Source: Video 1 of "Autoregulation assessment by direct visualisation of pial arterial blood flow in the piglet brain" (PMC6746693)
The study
The authors build a closed cranial window model in anaesthetised, ventilated 6-week-old piglets. They film vessels on the brain surface to measure vessel diameter and red blood cell velocity, and use these to study how flow responds when blood pressure is changed.

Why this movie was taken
It illustrates the imaging method, as a view through the window. About 4–7% of the circulating red blood cells were labelled with the green dye CFSE and reinjected; labelled cells appear bright. The vessels are not labelled: they appear dark against the autofluorescence of the brain tissue (negative contrast). Single greyscale panel, epifluorescence microscope with a GFP filter and high-speed camera. The study recorded at 170–200 frames per second; this movie is slowed to 25% of the original speed. No clock is printed. The printed scale bar appears to read 100 µm. The caption mentions a pial arteriole but does not say which vessel it is; the animal's blood pressure state is not stated.

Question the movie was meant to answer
Can individual labelled red blood cells be seen and followed in the surface vessels, and if so, where and how do they move?

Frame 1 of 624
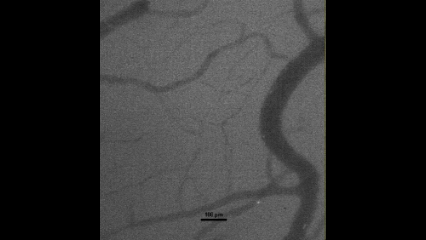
The pial circulation is a network of arterioles and veins on the brain surface. Arterioles feed penetrating branches into the cortex, and veins collect the returning blood. In autoregulation, arteriolar smooth muscle constricts when blood pressure rises and relaxes when it falls, holding flow fairly steady. Flow depends on both vessel calibre and blood speed, so the study measures diameter together with the velocity of individual red cells. Labelling only 4–7% of the cells should leave each one separable from its neighbours.

Here the blood columns stand out dark against cortical autofluorescence, probably because haemoglobin absorbs the light. A winding trunk, roughly 80 µm across by the scale bar, joins a side branch less than half as wide, with finer vessels between the larger ones. Some vessels fade or end abruptly, probably where they dive into cortex or leave focus. All the larger vessels are open and filled, but one frame cannot show whether blood is moving. Nor can it identify artery or vein: flow diverging into the branches would favour an arteriole, flow converging a vein.

The trunk already holds possible labelled cells: a small pale fleck at the convex wall of its bend and an elongated one in its lower part, as a cell moving during the exposure would leave. A brighter point lies at the tip of a short vessel below the side branch; it could be a CFSE-labelled cell or something stationary, and only movement will tell.

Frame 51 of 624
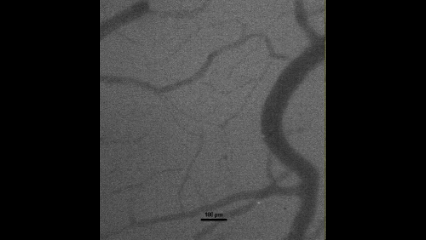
The trunk carries blood toward the side branch, and individual CFSE-labelled red cells already show it. Two dim cells slide along the convex wall of its bend, covering about 150–180 µm each. The leading one quickens from about 0.6 to 0.9 mm/s as it nears the side branch; the trailing one runs at about 0.5–0.6 mm/s if every recorded frame was kept. Fainter cells in midstream move at nearly 2 mm/s, as expected of laminar flow, which is slowest at the wall. The elongated fleck in the lower trunk leaves the window in the same direction.

The winding vessel streams away from its trunk-side end. In the limb below the small central fork, dark clusters of red cells separated by pale gaps move toward the fork at roughly 0.25 mm/s, so the limb fades as a gap passes: broken, nearly single-file flow.

The trunk and side branch keep their calibre, but this spans only about 0.3 s, while arteriolar autoregulation generally takes seconds. The bright point stays put, so it is not a freely flowing cell.

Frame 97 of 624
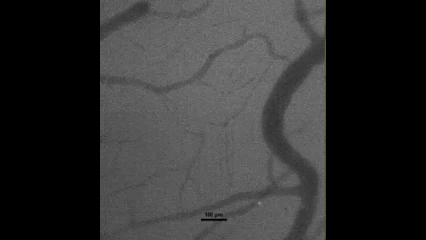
The trunk is probably delivering blood into the side branch. The leading convex-wall cell reaches the branch mouth, and a labelled cell then appears in the branch and travels outward, away from the trunk, to roughly 320 µm from its origin. It speeds up from about 1 to 1.6 mm/s if every recorded frame was kept. Blood dividing here would make the trunk an arteriole, since a collecting vein would receive blood from its branches.

The trailing wall cell moves more slowly, about 0.4–0.5 mm/s, while a cell that enters in midstream runs at about 1.4 mm/s. Another labelled cell has just entered at the opposite, concave wall.

The limb below the small central fork, which had nearly vanished, is a thin dark line again. Its red-cell clusters keep moving toward the fork with pale gaps between them, so changing cell content explains its fading better than image quality alone.

The larger vessels hold their calibre, but about a quarter of a second says nothing about autoregulation. The bright point remains fixed, which fits an arrested labelled cell or stationary fluorescence.

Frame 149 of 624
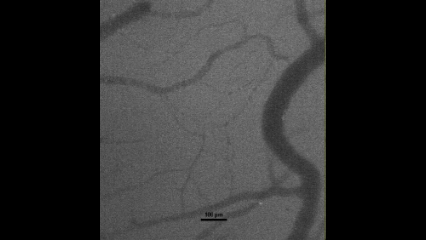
Blood is dividing from the trunk into the side branch, so the trunk behaves as an arteriole. A labelled cell crosses most of the side branch, moving away from the trunk and quickening from about 1.3 to 2.2 mm/s if every recorded frame was kept. The trailing convex-wall cell meanwhile reaches the branch mouth, speeding up as it arrives; a faint fleck then appears beyond the mouth and may be the same cell.

The trunk shows how its stream is layered. A cell in midstream covers about 370 µm at 1.3 mm/s, while one at the concave wall covers about 260 µm at 0.8–1.0 mm/s, quickening late. That wall cell is the fleck now sitting on the inner side of the bend.

The fine vessels form a connected mesh, and several also sharpen together as image smoothing lifts, so their visibility is not a simple measure of filling. The trunk and side branch keep their calibre. The brain surface and the bright point shift together by a few micrometres, which keeps the point a fixed object.

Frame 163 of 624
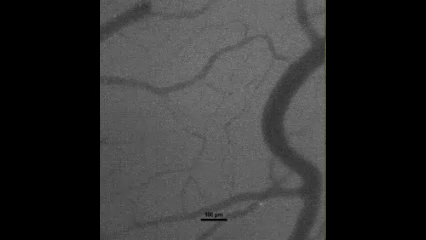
The labelled cell at the trunk's concave wall is carried onward, round the inside of the bend toward the side branch. It covers roughly 120 µm at about 1.6 mm/s if every recorded frame was kept, faster than before, and is now fainter. It has gained speed without a visible change in trunk calibre. A slight move into faster fluid or a pulse of flow could explain this, and one cell cannot separate them.

The winding branch briefly shows a pale break near its crest, where a fine vessel meets it, then becomes continuous again. A stretch of plasma arriving from that vessel might do this, but the break coincides with strong image smoothing and does not clearly travel, so I would not count it as a cell or a gap.

The trunk and side branch hold their calibre, and the tissue and bright point shift together by several micrometres. Under a tenth of a second is too short to expect an autoregulatory response.

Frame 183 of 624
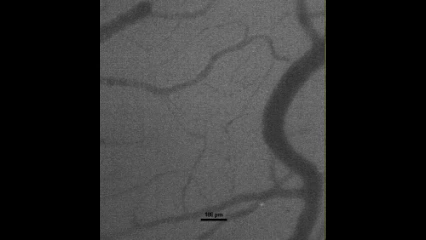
The concave-wall cell keeps travelling in the trunk, now fading but still traceable, through the second bend toward the side branch. It covers roughly 130 µm and slows from about 1.6 to nearer 1 mm/s if every recorded frame was kept. It remains on the wall opposite the branch mouth, so it should pass the branch rather than enter it. Elsewhere the column looks evenly dark, but unlabelled cells moving in dense blood would look just as uniform, so this does not mean flow has stopped.

The fine vessel from the central fork reads as a line down to the side branch, while the short limb above it has faded again. Red-cell clusters and pale gaps move through both stretches, away from a point between them, so blood probably rises from deeper tissue there and splits. Image smoothing adds to the flicker.

The larger vessels keep their calibre, and the tissue and bright point are displaced together by a few micrometres. About 0.1 s is too brief to judge vascular tone.

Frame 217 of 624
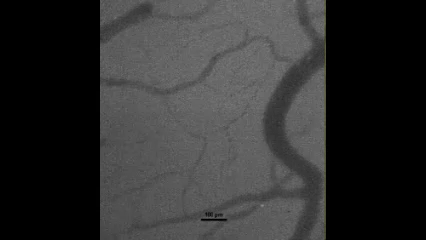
Red cells slow in one part of the trunk while new labelled cells enter upstream. The concave-wall cell passes the side branch on the opposite wall, staying in the trunk, and drops to about 0.4–0.5 mm/s if every recorded frame was kept. At the far end, a bright labelled cell comes in beside the upper branch and starts along the trunk.

The finest vessels are not all alike. The capillary beside the trunk, leading toward the central fork, holds a beaded row of red cells that creeps about 20 µm away from the fork. A dashed capillary nearby holds its beads in the same places against the tissue, so the creep is not brain movement. It is single-file flow at barely 0.1 mm/s; the fixed dashes could be stalled red cells or a capillary weaving through focus.

The trunk, side branch and bright point shift together by about 4–5 µm relative to the scale bar, with calibre unchanged. At most 0.2 s has passed, too short to test autoregulation.

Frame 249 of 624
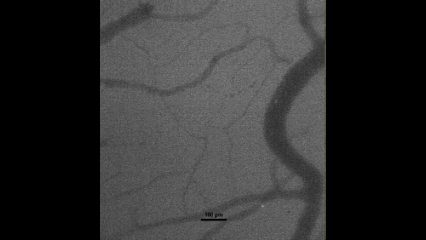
The trunk's stream carries labelled red cells in clearly different layers. A bright CFSE-labelled cell advances from just past the junction with the upper branch toward the bend, covering about 200 µm at 1.0–1.3 mm/s if every recorded frame was kept. It ends nearer the convex wall than the midline.

A second, dimmer cell lies beside the convex wall and is overtaken. It covers about 120 µm and slows to about 0.4 mm/s, although the bright cell passes it in the same vessel at over twice that speed. It is therefore probably in the slow fluid right against the endothelium, or touching it. Past the side branch, the earlier concave-wall cell creeps on at about 0.4 mm/s.

Three cells at three speeds at the same moment cannot be explained by the pulse, which would act on all of them; position in the stream matters more. Trunk calibre is unchanged, and the fixed bright point does not share the travel.

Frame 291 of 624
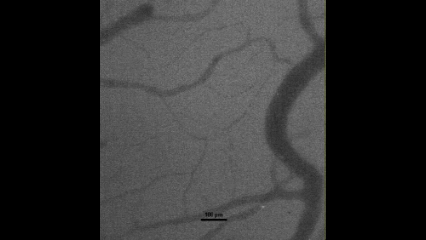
The bright labelled cell rounds the bend near the convex wall, still heading for the side branch. It covers about 210 µm at roughly 0.9 mm/s if every recorded frame was kept, a little slower than in the straighter stretch upstream, and remains faintly traceable. Wall drag could explain this; no pulse common to the tracked cells is evident.

Behind it, the dim cell on the same wall nearly stalls, falling from about 0.4 to only 0.1 mm/s without fully stopping. A freely carried red cell at the edge of the column should move faster, so brief contact with the endothelium is possible. It could also be a labelled white cell carried over in the preparation, since white cells are the usual cells to roll; neither is shown here.

Below the side branch, the cell on the opposite wall continues at about 0.35–0.4 mm/s and leaves the window. Trunk calibre holds, and the tissue shifts only a few micrometres, far less than these cells travel.

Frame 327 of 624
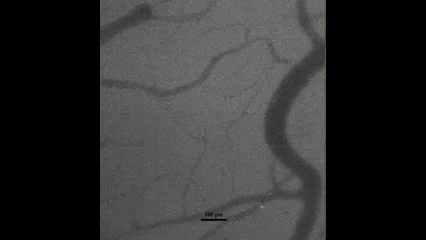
The trunk delivers a labelled red cell into the side branch, so blood divides here as it does in an arteriole. The bright cell finishes the bend, turns through the branch mouth and travels outward along the branch in successive positions, about 150 µm from the trunk so far. It accelerates, from about 0.9 mm/s in the bend to 1.35 mm/s on approach and 2.3 mm/s inside the branch if every recorded frame was kept. A narrower vessel with faster flow, and a cell nearer the middle of its stream, would both do this.

The dim cell on the trunk's convex wall has hardly moved, at about 0.15 mm/s, while the bright cell was drawn away. Near-wall interaction therefore explains it better than low flow in the trunk.

The branch looks thinner and paler near its origin as the cell's streak passes, but its mean width does not change, so this is not constriction. Trunk calibre also holds, and the tissue moves only a few micrometres.

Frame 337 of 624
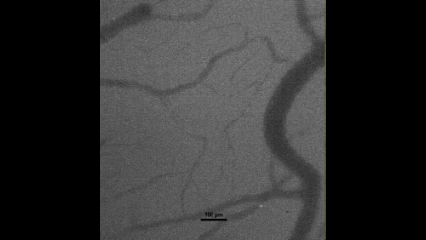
The side branch carries the labelled cell steadily away from the trunk. It covers a further 120 µm or so, at about 2.2 mm/s if every recorded frame was kept, passing above the fixed bright point. This confirms that blood leaves the trunk here, so the trunk is feeding a branch as an arteriole does.

The branch is dark again right up to its origin. Its brief thinning and pallor were not constriction: smooth muscle could not narrow and reopen an arteriole within about 0.05 s. The passing cell, image smoothing, or both explain it.

The winding branch appears to taper up to the trunk wall, but its blood streams away from that end, so joining the trunk would make it another outlet and passing beneath would make it a separate vessel. The dim wall cell in the trunk moves at only about 0.2 mm/s. Trunk calibre holds, and the tissue shifts with the bright point by only about 4 µm.

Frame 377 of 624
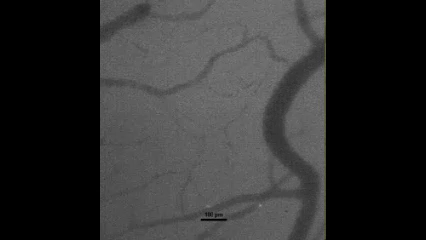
One labelled red cell can now be followed from the trunk through the side branch into a much finer vessel. After running about 450–500 µm along the branch, it turns into a thin offshoot, climbs to a small fork, rounds it and comes back down toward the branch. The fleck now beside the branch's upper margin is this cell, in the fine vessel rather than in the branch itself. It averages roughly 2–2.5 mm/s if every recorded frame was kept, fast for so thin a vessel, which fits a precapillary arteriole. The successive divisions, from trunk to branch to offshoot, make the trunk an arteriole.

In the trunk, the dim cell on the convex wall edges forward at 0.2–0.3 mm/s, a little faster than at its slowest. Another bright labelled cell has just entered beside the upper branch and starts along the same wall.

Calibres hold over roughly 0.2 s. The vessels and the fixed bright point drift together by a few micrometres.

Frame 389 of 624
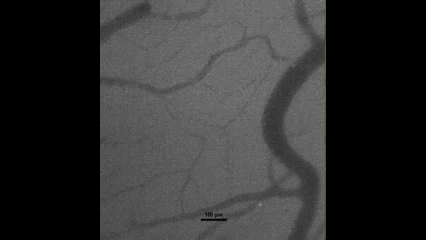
The trunk is carrying another CFSE-labelled cell along its convex wall, past the end of the winding branch. It advances about 50 µm toward the bend at 0.8–1.0 mm/s if every recorded frame was kept, roughly ten times the tissue movement. Ahead of it on the same wall, the dim slow cell is speeding up again, to nearly 0.5 mm/s, so whatever held it back did not hold it firmly.

The cell that had come down the thin offshoot beside the side branch disappears. It probably dives out of focus there, as expected where a small arteriole turns into the cortex, though its exit is not seen.

Several fine vessels sharpen together, so part of their changing look is visibility. The larger vessels hold their calibre, but about 0.07 s cannot test autoregulation.

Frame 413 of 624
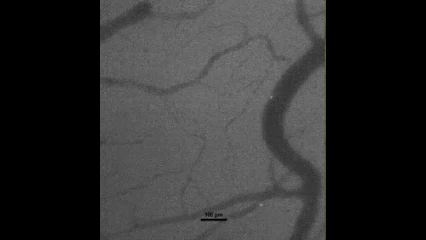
The trunk carries the bright labelled red cell about 140–150 µm along the convex wall, from near the end of the winding branch toward the bend, in fairly even steps without reversing. Tissue motion of a few micrometres cannot account for this. If every recorded frame was kept, the cell averages about 1 mm/s, similar to the earlier bright cell on this side of the trunk.

The dim cell ahead on the same wall now moves at about 0.55 mm/s, several times its slowest speed, while trunk calibre is unchanged. Its near-stall was therefore temporary and local. A brief brush with the endothelium, or drifting out into faster fluid, would explain it.

The bright cell stays at the very edge of the blood column yet does not pause, so it is neither adhering to the endothelium nor rolling slowly. Haemoglobin in the dense column probably hides labelled cells travelling deeper, biasing what we see toward cells near the surface and walls.

Both cells lie on the side from which the side branch draws its blood, so they may be headed into it.

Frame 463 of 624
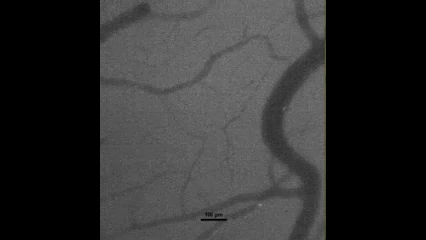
The trunk shows labelled red cells moving along both walls in the same direction. The bright cell continues about 270 µm along the convex wall through the bend, dimming but still traceable. It quickens from about 0.8 to 1.3 mm/s as it nears the side branch, as the earlier branch-bound cell did. The slow cell on the same wall runs at 0.7–0.8 mm/s just ahead of it, so it has recovered fully from its near-stall.

Meanwhile another bright CFSE-labelled cell appears near the upper-branch junction and follows the concave wall for about 240 µm at a steady 1.1–1.2 mm/s if every recorded frame was kept. It does not quicken when the convex-wall cell does, so the gain probably belongs to the approach to the branch rather than to a shared pulse.

A pale stretch, probably plasma between red cells, also enters the fine vessel leading to the winding vessel's crest. Trunk calibre holds over about a quarter of a second.

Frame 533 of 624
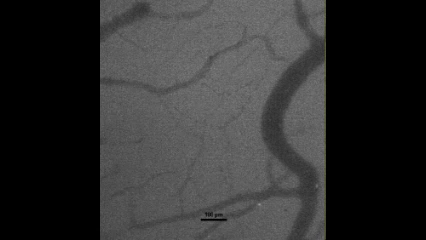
Blood at the two walls of the trunk goes to different places. The convex-wall cell reaches the side branch, turns in and is swept up the small vessel that leaves near the branch's origin. The concave-wall cell stays in the trunk, covering about 350 µm at 0.9–1.1 mm/s if every recorded frame was kept, and slows to about 0.6 as it draws level with the branch. A branch draws mainly from the layer on its own side, so position in the trunk decides a cell's route.

In the upper branch a labelled cell runs away from the junction at about 1.6 mm/s. The trunk is thus part of a dividing, arteriolar tree.

The winding vessel shows the opposite pattern. The pale gap in the fine vessel above it travels at about 0.8 mm/s, joins it at the crest and continues away from the trunk, so this vessel collects blood as a venule does. A labelled cell runs along the far vessel from its blunt end at about 1.9 mm/s. Another moves away from the fixed bright point along the short vessel, so the point is not blocking that vessel.

Trunk calibre holds over roughly 0.4 s.

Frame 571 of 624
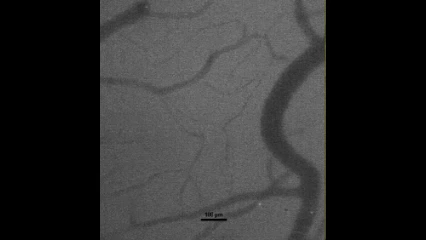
The concave-wall cell passes the side branch and slows in the lower trunk. It advances about 100 µm, falling from about 0.6 to 0.4 mm/s if every recorded frame was kept, less than half its earlier speed, without stopping. An earlier labelled cell on this same wall slowed to 0.4 mm/s in the same stretch well over a second before, and another cell upstream in the trunk now still moves at about 1.1 mm/s. A passing pulse trough is therefore unlikely. Lower flow or a slower wall layer below the branch fits better: the trunk also narrows from about 80 to 60 µm there, as an arteriole does after giving off a branch.

Near the far vessel, labelled cells in a thin vessel move toward the blunt end, where another cell then sets out along the far vessel. Flow gathering at that end, and running away from it, makes the far vessel probably a vein.

Trunk calibre does not change over time, so constriction or dilation does not explain the slowing.

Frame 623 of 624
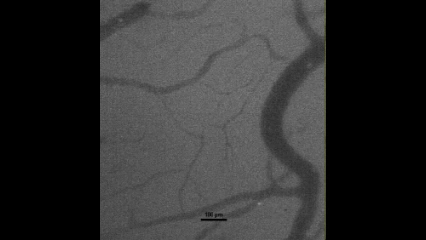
Blood moves at very different speeds across this pial network. A bright CFSE-labelled streak enters beside the trunk's upper end and runs about 140 µm out along the upper branch in successive positions. It moves at roughly 3.3 mm/s if every recorded frame was kept, fast enough to smear during an exposure. Another labelled cell enters the trunk there and travels in midstream for about 320 µm at 1.6 mm/s toward the side branch. Flow thus divides near this junction as it does at the side branch, in keeping with an arteriole.

The concave-wall cell creeps on below the side branch at about 0.4–0.55 mm/s until it leaves the window. The midstream cell upstream moves three times faster at the same time, so a slow local layer explains it better than a pulse trough.

In the far vessel, a labelled cell travels about 100 µm away from the blunt end at roughly 0.3–0.45 mm/s, in the direction expected of blood draining from the cortex.

Calibres hold, so individual cells can be followed here, but autoregulation is not tested.

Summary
Pial arterioles feed the cortex and veins drain it. Arterioles adjust calibre to steady flow, so both diameter and red-cell speed matter. The movie spans about 3.1–3.7 s if every recorded frame was kept, and speeds below share that assumption.

Labelled red cells move through the network from the first frames. The trunk, about 80 µm wide, carries them from the upper-branch junction toward the side branch: about 1.3–1.9 mm/s in midstream and mostly 0.4–1.2 mm/s near the walls. Cells on the convex wall enter the side branch, the clearest at about 1.7 s. That cell reaches 2.3 mm/s and continues into a fine offshoot by about 2 s; another turns into a small vessel at the branch's origin at about 2.6 s. Two cells on the opposite wall (about 0.5–1.6 s and 2.3–3.3 s) pass the branch and slow to about 0.4 mm/s in the narrower trunk beyond. The trunk's calibre stays within about 2% of its mean, so autoregulation is not tested. The brain surface slowly shifts by about 26 µm and partly returns, probably with breathing.

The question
Yes. Individual labelled cells can be seen and followed along both walls and in midstream of the trunk, into the side branch and its fine offshoots, and along the upper branch, the short vessel and the far vessel. None reverses and none is seen to stick. Blood divides at the side branch, so the trunk is an arteriole, as the caption suggests. The winding vessel collects a smaller vessel, and the far vessel appears to do so, so they are probably veins. Many deeper cells are faint or probably unseen, so peak flow may be underestimated. Midstream speed here is below the centre-line averages reported for mouse cortical arterioles, about 5.6 mm/s (PMC10362155), but species, pressure and depth differ.

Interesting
1. One cell on the convex wall nearly stalls, falling to about 0.1 mm/s, then recovers to 0.8 mm/s while others pass it at about 1 mm/s. It may have brushed the endothelium, or be a labelled white cell carried over in the preparation. A white-cell stain with the same tracking would separate these.

2. Two cells more than a second apart slow in the same place beyond the side branch. This argues for a persistent local cause rather than a pulse: blood lost to the branch, or a thick slow layer along that wall. Depth-resolved velocity profiles above and below the branch would decide.

3. One capillary's red cells creep at only about 15 µm/s, while the dark dashes in a neighbouring one do not move at all. Stationary red-cell shadows are how capillary stalls are recognised (PMC10495839), but a capillary weaving through focus could look the same. Longer imaging with labelled plasma would test this. The fixed bright point is not a full plug, because a labelled cell runs along its vessel; whether it is autofluorescence or a trapped cell stays open.

